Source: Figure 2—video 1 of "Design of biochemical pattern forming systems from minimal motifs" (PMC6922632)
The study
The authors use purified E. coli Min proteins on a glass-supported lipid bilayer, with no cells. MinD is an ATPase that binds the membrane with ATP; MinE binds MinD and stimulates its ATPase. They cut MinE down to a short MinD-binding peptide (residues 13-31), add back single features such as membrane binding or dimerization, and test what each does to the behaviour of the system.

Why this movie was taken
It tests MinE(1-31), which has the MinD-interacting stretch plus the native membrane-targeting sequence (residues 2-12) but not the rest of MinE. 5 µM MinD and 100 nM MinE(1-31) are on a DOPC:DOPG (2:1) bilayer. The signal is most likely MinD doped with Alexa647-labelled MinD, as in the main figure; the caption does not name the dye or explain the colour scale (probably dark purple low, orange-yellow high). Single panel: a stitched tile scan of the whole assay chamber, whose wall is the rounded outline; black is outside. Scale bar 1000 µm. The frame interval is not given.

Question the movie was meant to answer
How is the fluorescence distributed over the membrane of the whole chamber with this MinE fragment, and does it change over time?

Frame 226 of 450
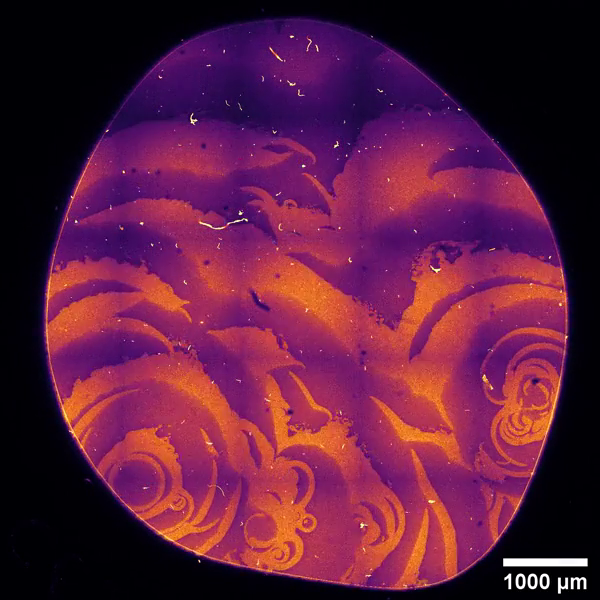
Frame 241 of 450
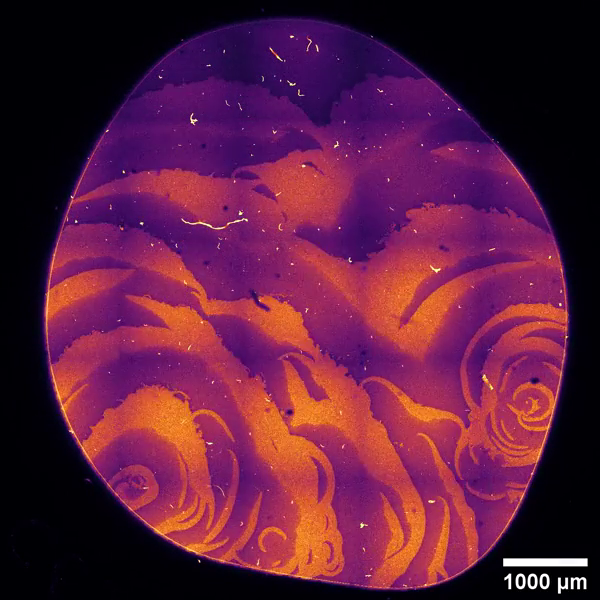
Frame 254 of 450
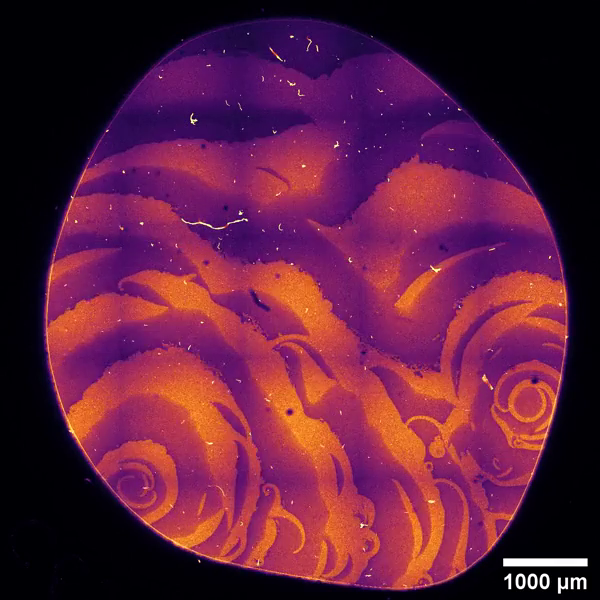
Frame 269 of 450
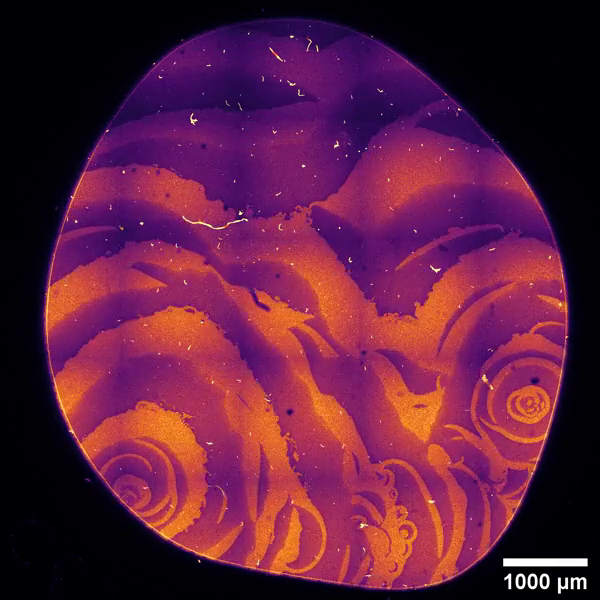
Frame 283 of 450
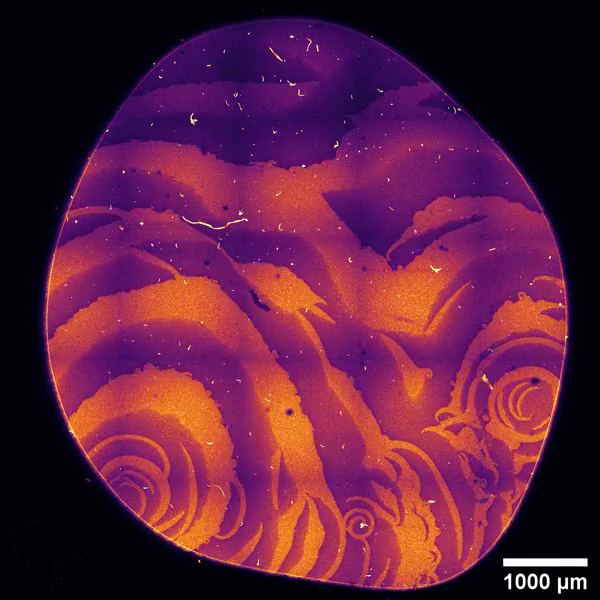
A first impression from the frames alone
Wave dropping with broad-narrow alternation, like alternans and conduction block. MinD returned about every 16-18 frames near the sources but about every 31-36 higher up, so roughly every second wave is lost. The frames show thin bands tapering out between broad ones, and sources surrounded by narrow rings inside a much broader outer band. In other excitable media, alternation of long and short responses precedes 2:1 block. If MinD follows the same rule, the pattern coarsens because membrane needs longer recovery than the source allows. Fusion of neighbouring bands is an alternative way to lose waves.

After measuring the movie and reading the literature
Crowded Min waves thin out without alternating
In one chamber, rapid MinD waves leaving three source regions return about half as often far away, partly because the wave train stretches and partly because closely spaced waves merge or fade (39 waves became 19 on the right, but only 29 became 24 on the left), and no excess long-short alternation was detected.

Three tests that this reading needs were not run: front speed against gap at one fixed radius, an artificial-alternans control, and a replicate chamber. The conclusions concern one chamber and three source regions.

MinD sweeps over the membrane as bright bands separated by dark, vacated zones. The first reader saw bands return about twice as often near the sources as higher up, and proposed heart-like alternans followed by 2:1 block.

The gradient is real. One frame in three is a duplicate, so I used 300 unique frames. Median return time rises from 9-10 near the left and right sources to 22 far away, without a step.

A period ratio does not itself show lost waves, because distant membrane was still receiving older, slower waves. I counted cycles between the same two surviving waves at two distances. Right: 39 became 19. Left: 29 became 24. Bottom: 41 became 32. Periods rose 1.7- to 2.4-fold in all three. Halving is thus clear in one region of three, and the inner left segment showed no loss (81 to 85). New bands also start on the way. Thinning is part stretching, part loss.

Fronts after short gaps took 8-9 frames per 20 pixels, and 5 after long gaps. This fits a dispersion relation, known in BZ chemistry (PMC8537810), but radii were pooled, so position or curvature could contribute.

Waves are lost by merging and by fading. At threshold 0.5 merging leads, about 56 mergers to 12 fades on the left and 58 to 23 on the right; at 0.6 the right is close to even (39 to 44). Fading bands follow their predecessor closely, by 2-3 frames against 8-9, and the gap behind matters less. That favours the reader's recovery idea, but these bands are also the narrowest, fades are few, and the effect is weaker at threshold 0.4.

Alternation exceeded shuffled order at none of five sites. Without a positive control, weak alternation could be missed.

In video 3, one steady source sends 29 rings in 85 decoded frames, and 10-15 remain at 100 pixels on four of four rays. Travel delay is unlikely there; fade or fusion is unresolved and sampling is coarse.

The paper reports chaos, no set wavelength and coexisting scales; I found no wave-loss analysis in the passages and figures opened. I judge this a new example of known wave-train behaviour (about 0.6), with alternans about 0.07. A role for MinE release or MinD reloading is inference.

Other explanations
1. Alternans leading to 2:1 block (the reader's). For: fading follows short gaps; duration-gap slope about 1 in the far field. Against: alternation above shuffled at 0 of 5 sites, slope <1 near sources, gradual period change, halving in 1 of 3 regions. No positive control was run. About 0.07.

2. Pure fusion, no recovery effect. For: fusions outnumber fades up to mid threshold, strongly on the left; own width predicts fading. Against: fades occur at every threshold; pooled front speed depends on the preceding gap. About 0.2.

3. Travel delay only: distant membrane still shows waves sent when sources were slower. For: sources speed up, and the fast left train had not reached the top; left inner counts show no loss. Against: the same waves stretch in 3 of 3 regions and decline between the radii. Certain contributor; about 0.1 as sole cause.

4. Far membrane on its own slower clock, partly entrained. For: jagged fronts appear in long-dark membrane; early chamber-wide swings. Against: later far bands connect to sources in the kymographs. About 0.2, mostly as a contributor.

5. Artefact. Duplicates rescale periods by 2/3 but not ratios; mean signal is steady in the last half; flat-fielding applied. Below 0.03 for the period gradient.

Rivals 2-4 can act together with the main reading.

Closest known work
Nearest opened: PMC8537810 (passages), BZ wave trains. Same: widely spaced waves run faster (dispersion relation); an even train becomes dense and sparse. Differs: chemical ring, no thinning around sources. What is left as new: the wave counts and period gradient in reconstituted Min proteins, and the loss zone in video 3. Its reference 22 (Manz, Ginn & Steinbock 2006, 'Propagation failure dynamics of wave trains in excitable systems') may be nearer by title; not opened, so novelty is not secured against it.
PMC6922632 (opened): same movies; chaos, no set wavelength, coexisting scales; no wave-loss analysis found.
PMC9388104 (passages): Min patterns of different type coexist with a sharp boundary, set by a bulk-height wedge. Differs: imposed geometry; no wave dropping in the passages read.
PMC4935945 (abstract only): alternans instability and dynamical Wenckebach block in heart models.
PMC2720971 (abstract only): pacing-dependent alternans and block in an excitable cable model.
PMC5473585 (abstract only): MinE membrane-targeting mutants change Min wavelength.

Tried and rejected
Local period ratio as proof of dropping: rejected, since it mixes travel delay, stretching and loss; replaced by counts between the same two waves. First such count gave 24->24 on the left and changes with start time and threshold, so a check's spread is reported, including segments without loss. First taper tally (181 dark, 47 bright ends) repeated events across columns and ignored births; clustering and re-thresholding removed the fusion-only conclusion. Alternans in duration and in ring amplitude: negative; near-source durations of 3-7 uf are coarsely sampled and no positive control was run, so weak alternation is not excluded. Zigzag below shuffled at some sites probably reflects slow drift of duration, which would also mask weak alternation. Fixed drop radius: absent in the main movie, present at one source in video 3. Fade against fusion in video 3: unresolved.

